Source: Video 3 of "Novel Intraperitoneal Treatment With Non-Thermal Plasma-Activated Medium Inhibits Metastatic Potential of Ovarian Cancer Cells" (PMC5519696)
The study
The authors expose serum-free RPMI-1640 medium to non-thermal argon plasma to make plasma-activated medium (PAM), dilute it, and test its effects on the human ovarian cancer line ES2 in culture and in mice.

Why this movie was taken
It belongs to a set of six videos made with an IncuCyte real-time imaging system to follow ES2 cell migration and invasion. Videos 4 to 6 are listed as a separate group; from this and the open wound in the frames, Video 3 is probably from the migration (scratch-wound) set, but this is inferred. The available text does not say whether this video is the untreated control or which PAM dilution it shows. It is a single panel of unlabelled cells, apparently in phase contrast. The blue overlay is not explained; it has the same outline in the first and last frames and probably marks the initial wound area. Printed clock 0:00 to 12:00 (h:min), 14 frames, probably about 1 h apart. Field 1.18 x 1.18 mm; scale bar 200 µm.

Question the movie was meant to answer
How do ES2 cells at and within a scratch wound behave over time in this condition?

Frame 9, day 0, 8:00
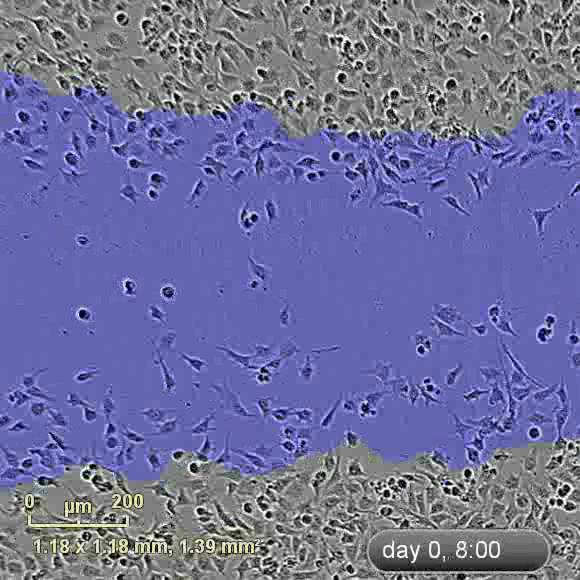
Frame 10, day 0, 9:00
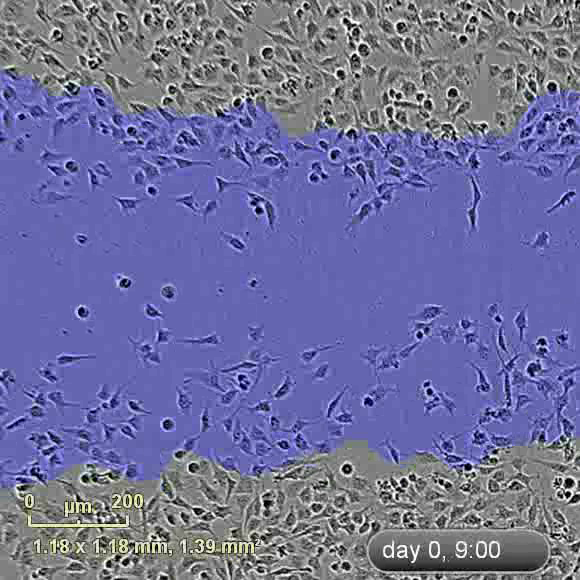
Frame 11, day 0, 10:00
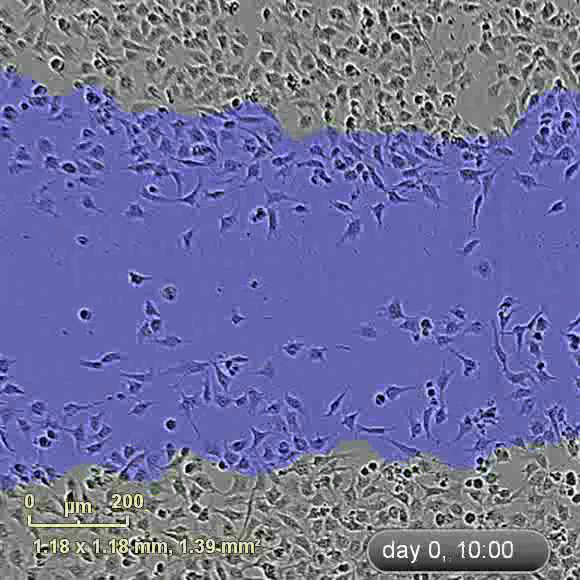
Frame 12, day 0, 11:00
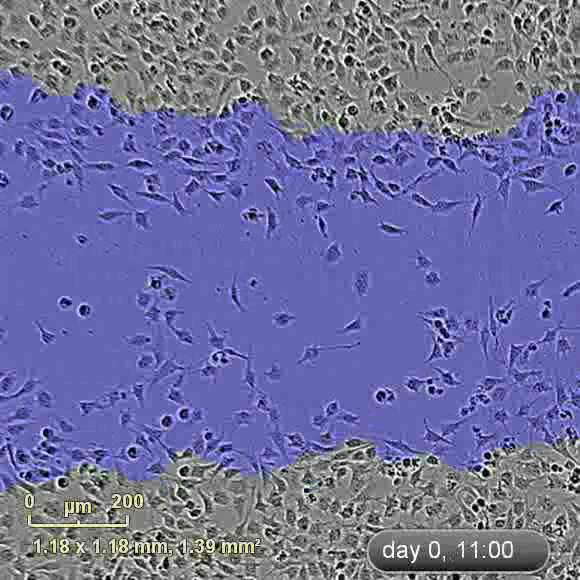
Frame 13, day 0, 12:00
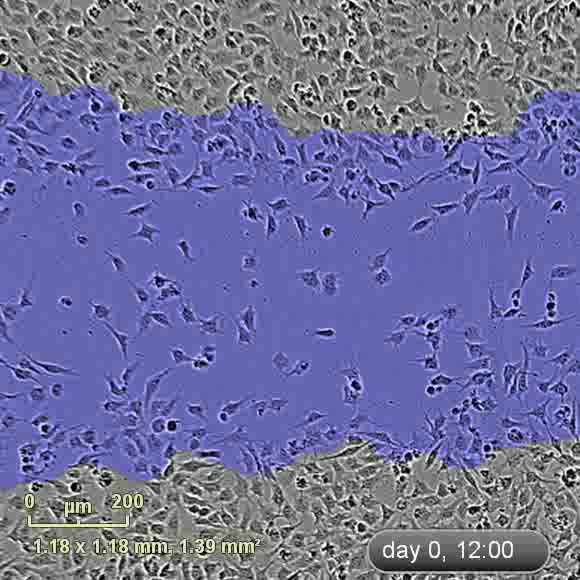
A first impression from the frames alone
A leader seems to lose its long processes, become a fan-shaped cell and then run much faster along the wound. The isolated leader has a triangular body with long processes at 8:00 and a compact, broad, grainy shape at 9:00. It is then linked by nearest match to a flat, tail-less cell at 10:00, 11:00 and 12:00. If this is one cell, its steps go from about 40-50 µm/h (6:00-9:00) to about 100-130 µm/h for three hours, mostly in one direction along the wound. The notes treated the 9:00-10:00 jump as doubtful because of its size, but the next two steps are similar, so the jump fits a sustained fast run. In other cells, loss of a long adherent tail or a change in the balance of adhesion and contractility can convert slow mesenchymal crawling into fast fan-like gliding. Here that switch is a guess. It would mean a minority of isolated ES2 cells fill mid-wound in a different motility mode from the spindles.

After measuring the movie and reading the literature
No shown link between fan shape and speed
Isolated ovarian cancer cells in a scratch wound can apparently cover about 70-100 micrometres in an hour, but hourly frames do not show that one cell became fan-shaped and then sped up, and a rod-shaped cell in a sister movie moved about as far.

The claim needs one cell followed securely from 9:00 to 12:00, and that test came out against it: none of the three fast links is secure. The first reader proposed that an ES2 cell ahead of the upper front lost its long processes, became fan-shaped and ran at 100-130 µm/h. The supplement identifies the well as PAM 1:8.

The distances are right: steps of about 45-49 µm, then 129, 107 and 102 µm, while debris holds still. But at 9:00-10:00 five bodies lie closer to the flat cell than the leader does, and the linked cell has half the leader's mask area. At 10:00-11:00 least-cost linking chose the reader's link in 0 of 8 settings. At 11:00-12:00 another flat cell is 46 µm from the endpoint, against 102 µm. In the reader's favour, the leader has no successor within 125 µm except a slow spindle at 75 µm, unless it left by the right edge.

Some fast movement survives without linking. Two cells at 11:00 have no listed body within 89 and 100 µm an hour earlier; a harsher automatic bound is about 70 µm. No thin cell was detected at the empty sites. Settling from above is not excluded.

A link between form and speed is not shown. The probable leader was already broad at 7:00 and then moved only 45 µm; it was three-armed at 8:00 and broad again at 9:00. That early link was made by eye. In Video 2 (PAM 1:64), one rod-shaped cell has no body within 102 µm an hour later. Its candidate track gives 78, 102, 88, 82 and 63 µm through compact, rod and broad forms, although only two of five steps are free of close rivals. So fast movement is not confined to fan shapes. A weak proxy found no association of long displacement with aspect ratio in three movies; in this movie the far-moving bodies tended to be flatter and smaller, not significantly, and in Video 2 they were smaller. The control is too dense to compare, so no PAM effect is claimed.

The paper reports only population wound density and endpoint assays. Switching between lamellipodial modes in single cancer cells is known in H1299; there the shape-stable mode is slower. My reading, inferred, is ordinary mesenchymal heterogeneity seen hourly. A true fan-like switch in one cell remains possible, about 7%. Imaging every few minutes with a nuclear label would settle it.

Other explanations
1. True switch of one cell to a fan-shaped fast mode. For: steps of similar size and direction (129, 107, 102 µm); least-cost linking accepts the first at wide gates; the leader has no close successor except a slow spindle. Against: 0 of 3 late links secure; mask area halves at the first; broad but slow at 7:00; fast rod in Video 2. About 7%.
2. Wrong identity: the leader leaves by the right edge (39 px, about 79 µm) or goes elsewhere, and cells of the lower cluster supply the flat cells. For: nearer sources exist. Against: still needs steps of about 70-90 µm. This is one form of the best explanation, not added to it; whether it happened cannot be decided from these frames.
3. Passive carriage or resettling of loosely attached cells. For: floaters exist and spread within an hour. Against: the runners look spread, debris is static. No flow test was possible. About 10%.
4. Daughters of a division: two cells stay close at 10:00-12:00. No rounded mother seen at the site. About 3%.
5. Drift or a spliced frame: not supported by static debris and the regular clock.

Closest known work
PMC4749554 (opened, passages): H1299 lung cancer cells have two lamellipodial modes, Discontinuous (protrusion, polarization, tail retraction; about 80% of observations; faster) and Continuous (stable shape; slower), which spontaneously interconvert. Same: switching of shape and speed mode in single cancer cells on 2D. Differs: minute-scale imaging, and the stable-shape mode is the slower one, opposite to the reader's idea. What is left as new here: only an unproven instance in ES2 cells after PAM.
PMC8298526 (opened, passages): SKOV-3 cells tracked at a scratch, about 7-9 µm/h; different ovarian line, far slower.
PMC3086868 (not opened, abstract): substrate adhesion sets keratocyte shape; fish cells.
PMC10449835 (not opened, abstract): keratocytes switch between fast and slow modes; fish cells.

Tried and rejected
Unique mutual-nearest tracking: no step above 56 µm/h in 109 links across three movies and no shape-speed correlation among movers; the uniqueness rule censors long steps and missed the Video 2 run, so it is not evidence of absence. Forced-displacement bound: >=60 µm in 12 of 140 observations (this movie), 8 of 126 (Video 2), 1 of 214 (control). It recovers the Video 2 cell and the f11-f12 cells, but the largest early values are partly false because round cells spread into films below threshold, each cell can count twice, and the control is denser, so the counts are not speeds or a PAM effect. A companion track (473,218)-(470,245)-(423,260)-(381,260), steps 55, 100, 85 µm with rod and pointed forms, was dropped as proof: least-cost linking chose its first link in 0 of 8 settings and its second in 1 of 8. Masks merge the touching f12 and f13 pairs, so their shape numbers were not used. A check printed nothing and was rerun as a check. Searches for ES2 single-cell speeds and for PAM with single-cell motility found no match by title and abstract opening.

